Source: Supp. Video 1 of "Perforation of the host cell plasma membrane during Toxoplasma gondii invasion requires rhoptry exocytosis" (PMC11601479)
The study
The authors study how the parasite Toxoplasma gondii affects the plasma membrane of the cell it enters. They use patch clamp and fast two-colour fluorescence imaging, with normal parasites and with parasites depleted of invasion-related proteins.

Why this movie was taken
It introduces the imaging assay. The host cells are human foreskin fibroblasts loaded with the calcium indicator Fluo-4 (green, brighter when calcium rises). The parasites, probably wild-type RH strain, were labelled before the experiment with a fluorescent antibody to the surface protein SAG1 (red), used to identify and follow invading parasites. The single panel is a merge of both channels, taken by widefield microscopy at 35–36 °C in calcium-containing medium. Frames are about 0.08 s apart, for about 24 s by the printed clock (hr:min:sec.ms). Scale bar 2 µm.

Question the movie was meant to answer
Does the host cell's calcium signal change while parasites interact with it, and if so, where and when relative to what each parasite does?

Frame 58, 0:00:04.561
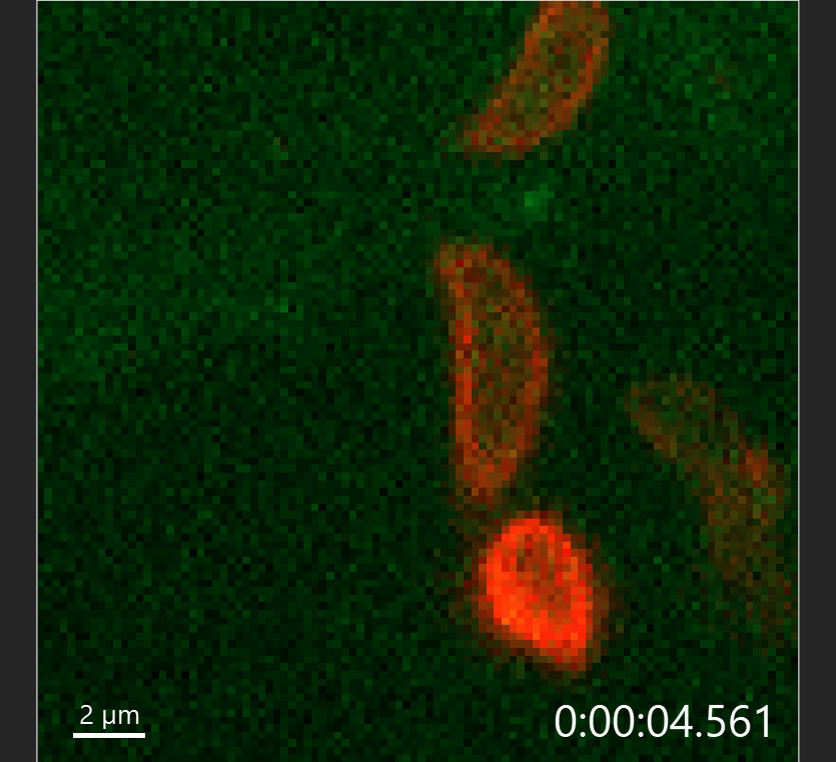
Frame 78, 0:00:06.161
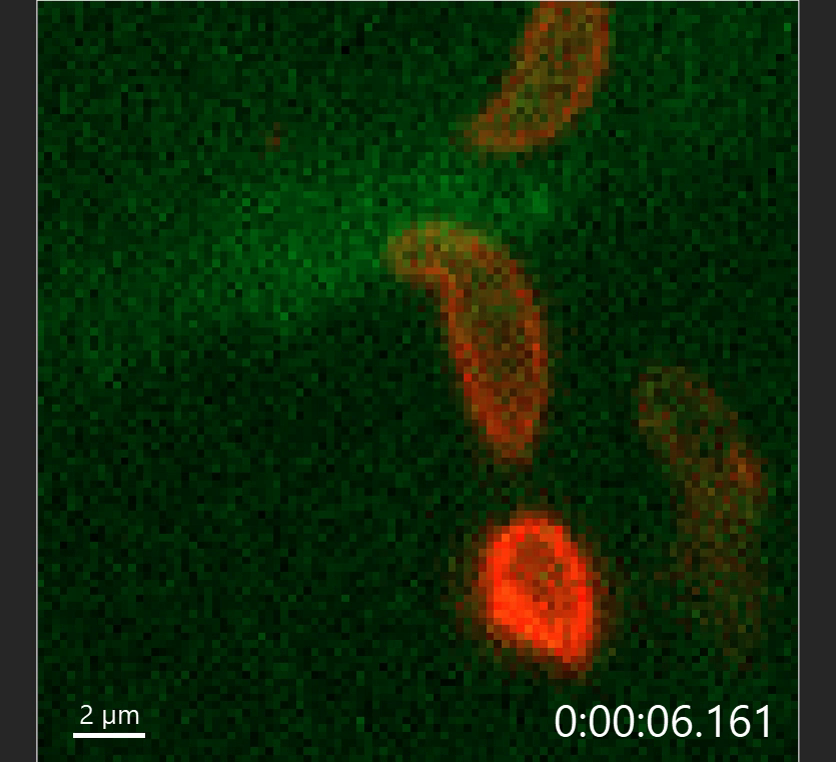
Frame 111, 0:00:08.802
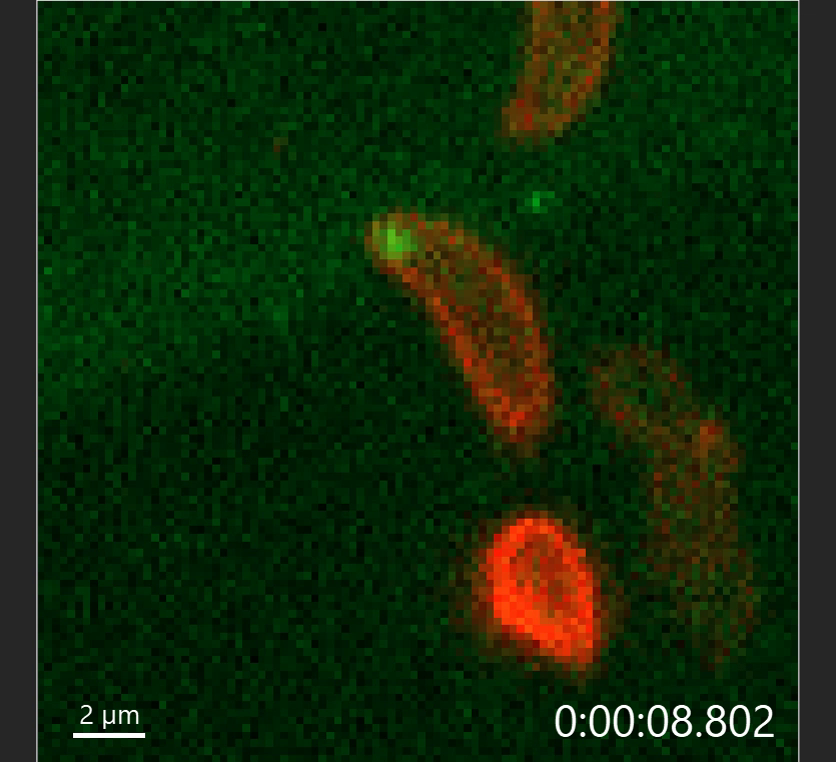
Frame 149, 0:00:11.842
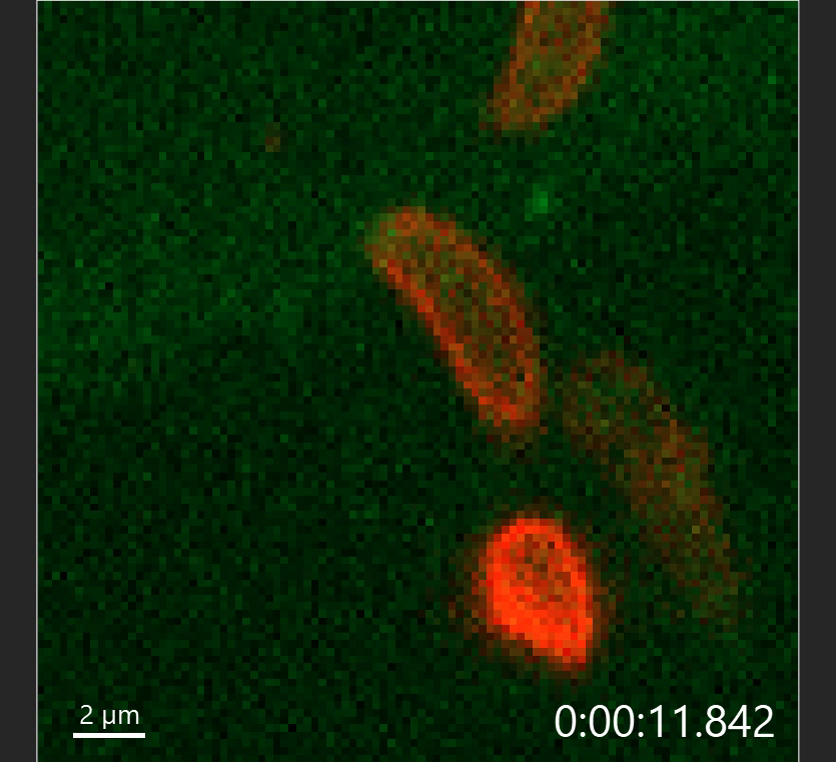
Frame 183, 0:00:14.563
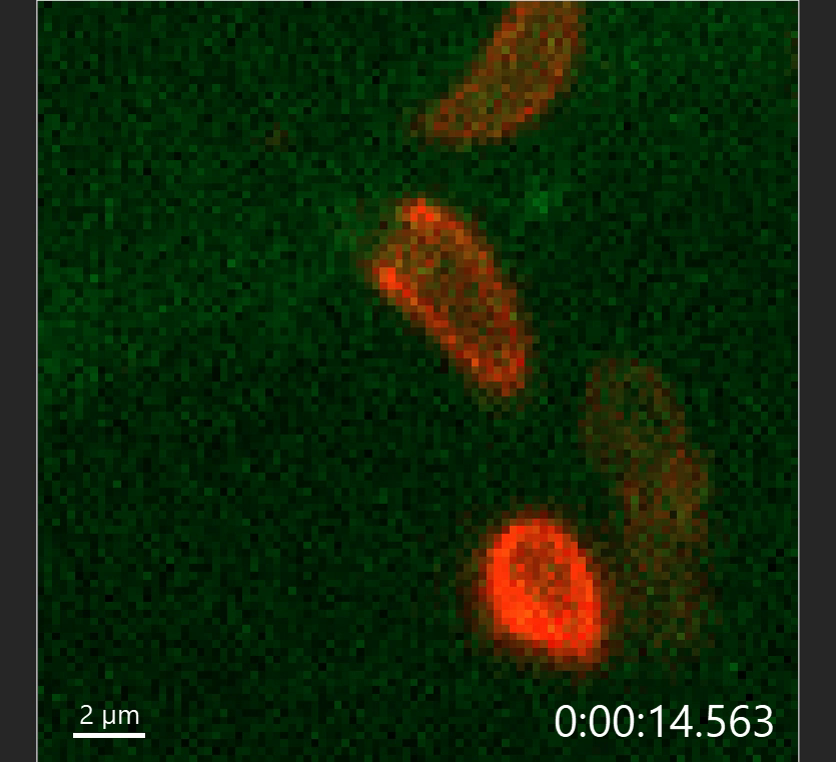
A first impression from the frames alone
A compact apical Fluo-4 spot builds while the host's cytosolic calcium is already falling. Seen: a submicrometre Fluo-4 spot emerges at about 6.4–6.5 s, after the fibroblast's diffuse rise has peaked, is brightest near 7.9 s and fades by about 11.8 s. It lies about 0.7 µm inside the SAG1 outline. The opposite time course argues against a simple optical remnant of the cytosolic transient. Inference: host dye may have passed into the parasite's apex through the same breach, or dye and calcium may sit in a nascent invagination or vesicle made by rhoptry discharge, or a small leak may persist in confined cytoplasm. If dye enters the parasite, exchange through the breach would run both ways, which the background does not mention.

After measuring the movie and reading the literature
Bright calcium-dye dot at an invading parasite's tip
As a Toxoplasma parasite starts to enter a cell, a tiny bright dot of calcium dye builds up at the parasite's front tip while the host's own calcium flash is fading; the authors already report this and suggest that host dye leaks into the parasite.

What cannot be tested comes first: these are merged widefield videos without a calcium-insensitive dye or depth information, so they cannot show that dye, as opposed to calcium, moves, or which compartment holds it.

What is seen is solid. When this tachyzoite's tip presses on the fibroblast, host calcium signal jumps at 6.1–6.2 s, tops out at about 6.3–6.5 s and decays with a time constant near 1.7 s. While it decays, a compact green dot forms at the apex. It exceeds noise from 6.56 s, peaks at 8.0 s at about 37 baseline standard deviations, and is gone by about 13 s. The host excess is at 40–45% when the dot is brightest. The dot lies 0.6–0.9 µm inside the SAG1 edge, does not follow the red signal, and random sites stay below a tenth of it. The reader was right, with small corrections.

The dot appears in 4 of 4 filmed invasions, three of which the authors selected to show it. The delay is less general: in 3 of 4 the dot peaks about 1.5, 3 and 5 s after the host, but in one Cal-520 movie it rises with the host flash and peaks within 0.3 s. Only one event shows the dot travelling past the moving junction with the tip. The NdP1-depleted, non-invading parasite shows no strong dot; a spike-in test says a strong one would have been visible. However, its tip excess rises from 8 to about 32, so it is not a clean negative, and I draw nothing from it.

The likeliest cause, at about 0.6, is host indicator crossing the breach into, or being caught at, an apical compartment. A calcium microdomain in nearby host cytoplasm or an invagination is the main rival.

None of this is new. The preprint's Discussion describes the dot, cites this movie for it and suggests two-way transfer with the parasite interior, likely the rhoptries. Supp. Fig. 8 shows it after the host peak, and the legends of Supp. Videos 3–5 call its appearance "subsequent". Figs 2 and 7 and Supp. Figs 1 and 7 do not plot it. The published version adds kymographs of the delay and states that Fluo-4 diffuses backwards through the perforation. Weiss and colleagues reported a punctate apical Fluo-4 signal in 112 of 248 malaria merozoite invasions in 2015, with the same rhoptry-filling idea. What remains is a trace of the dot for this movie and four uneven lags.

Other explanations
(1) Calcium microdomain in ordinary host cytoplasm or a nascent invagination close to the tip, fed by a lasting small leak or by rhoptry calcium: about 0.25. For: dye is already there, and the media-6 dot rises with the host flash. Against: 0.6–0.9 µm behind the SAG1 edge in the main movie and co-movement with the tip in media-5; overlap in depth is not excluded. (2) Indicator already inside the parasite (residual ester) reporting the parasite's own calcium: about 0.12. For: the NdP1-depleted parasite has a green internal speck before any transient and parasites show weak internal green. Against: no apical dot before perforation in the main movie, and it is submicrometre and apical. (3) Optical artefact (bleed-through, focus, remnant of the host flash): below 0.03 in the main movie, because red and host signals have different time courses; the host-flash part is less well excluded in media-6.

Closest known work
Nearest: PMC12549874 (EMBO Reports version, opened). Same lab and same movie series (Fig. EV5, Movies EV1, 3–5): a bright dot "after the initial calcium transient", kymographs showing the delay and tracking with the apical tip, and Fluo-4 proposed to diffuse the opposite way into a parasite compartment, carrying calcium or meeting high calcium. This covers the observation, delay and explanation; I read its text, not its figure images. PMC11601479 (preprint, opened): same dot and two-way reading. PMC4344246 (Weiss 2015, opened): Fluo-4-loaded red cells and P. falciparum; punctate apical signal in 112 of 248 invasions, mean 11.3 s, read as Fluo-4 entering the rhoptry or rhoptry calcium discharge; none seen in 127 contacts in calcium-free medium. Differs in species and slower imaging. PMC2816683 (keyword passages): dye loaded into merozoites, a different question. Left as new: only our trace of the dot in Video 1 and the lags in four events.

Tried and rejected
Bleed-through, focus change, noise and remnant of the host flash were tested and rejected for the main movie. Whole-field automatic search in other2 and other3 found pre-existing specks or the late SAG1 cap and was replaced by boxed tracking; the first media-5 positions lay on the box edge, and a wider box gave the same peak, 12.48 s. The first NdP1 tip script failed and was rerun: tip excess within 1.4 µm averaged 8.2 before and reached at most 31.7 afterwards, against 20–39 in the parasite's middle, which holds an older speck. Adding an artificial dot of 50 or 100 grey levels gave median readings of 53.7 and 85.7, so a dot as strong as the main movie's would have been seen, while a weak one cannot be excluded and may be present. An exponential fit to the dot's decay gave a meaningless negative offset and is not used.

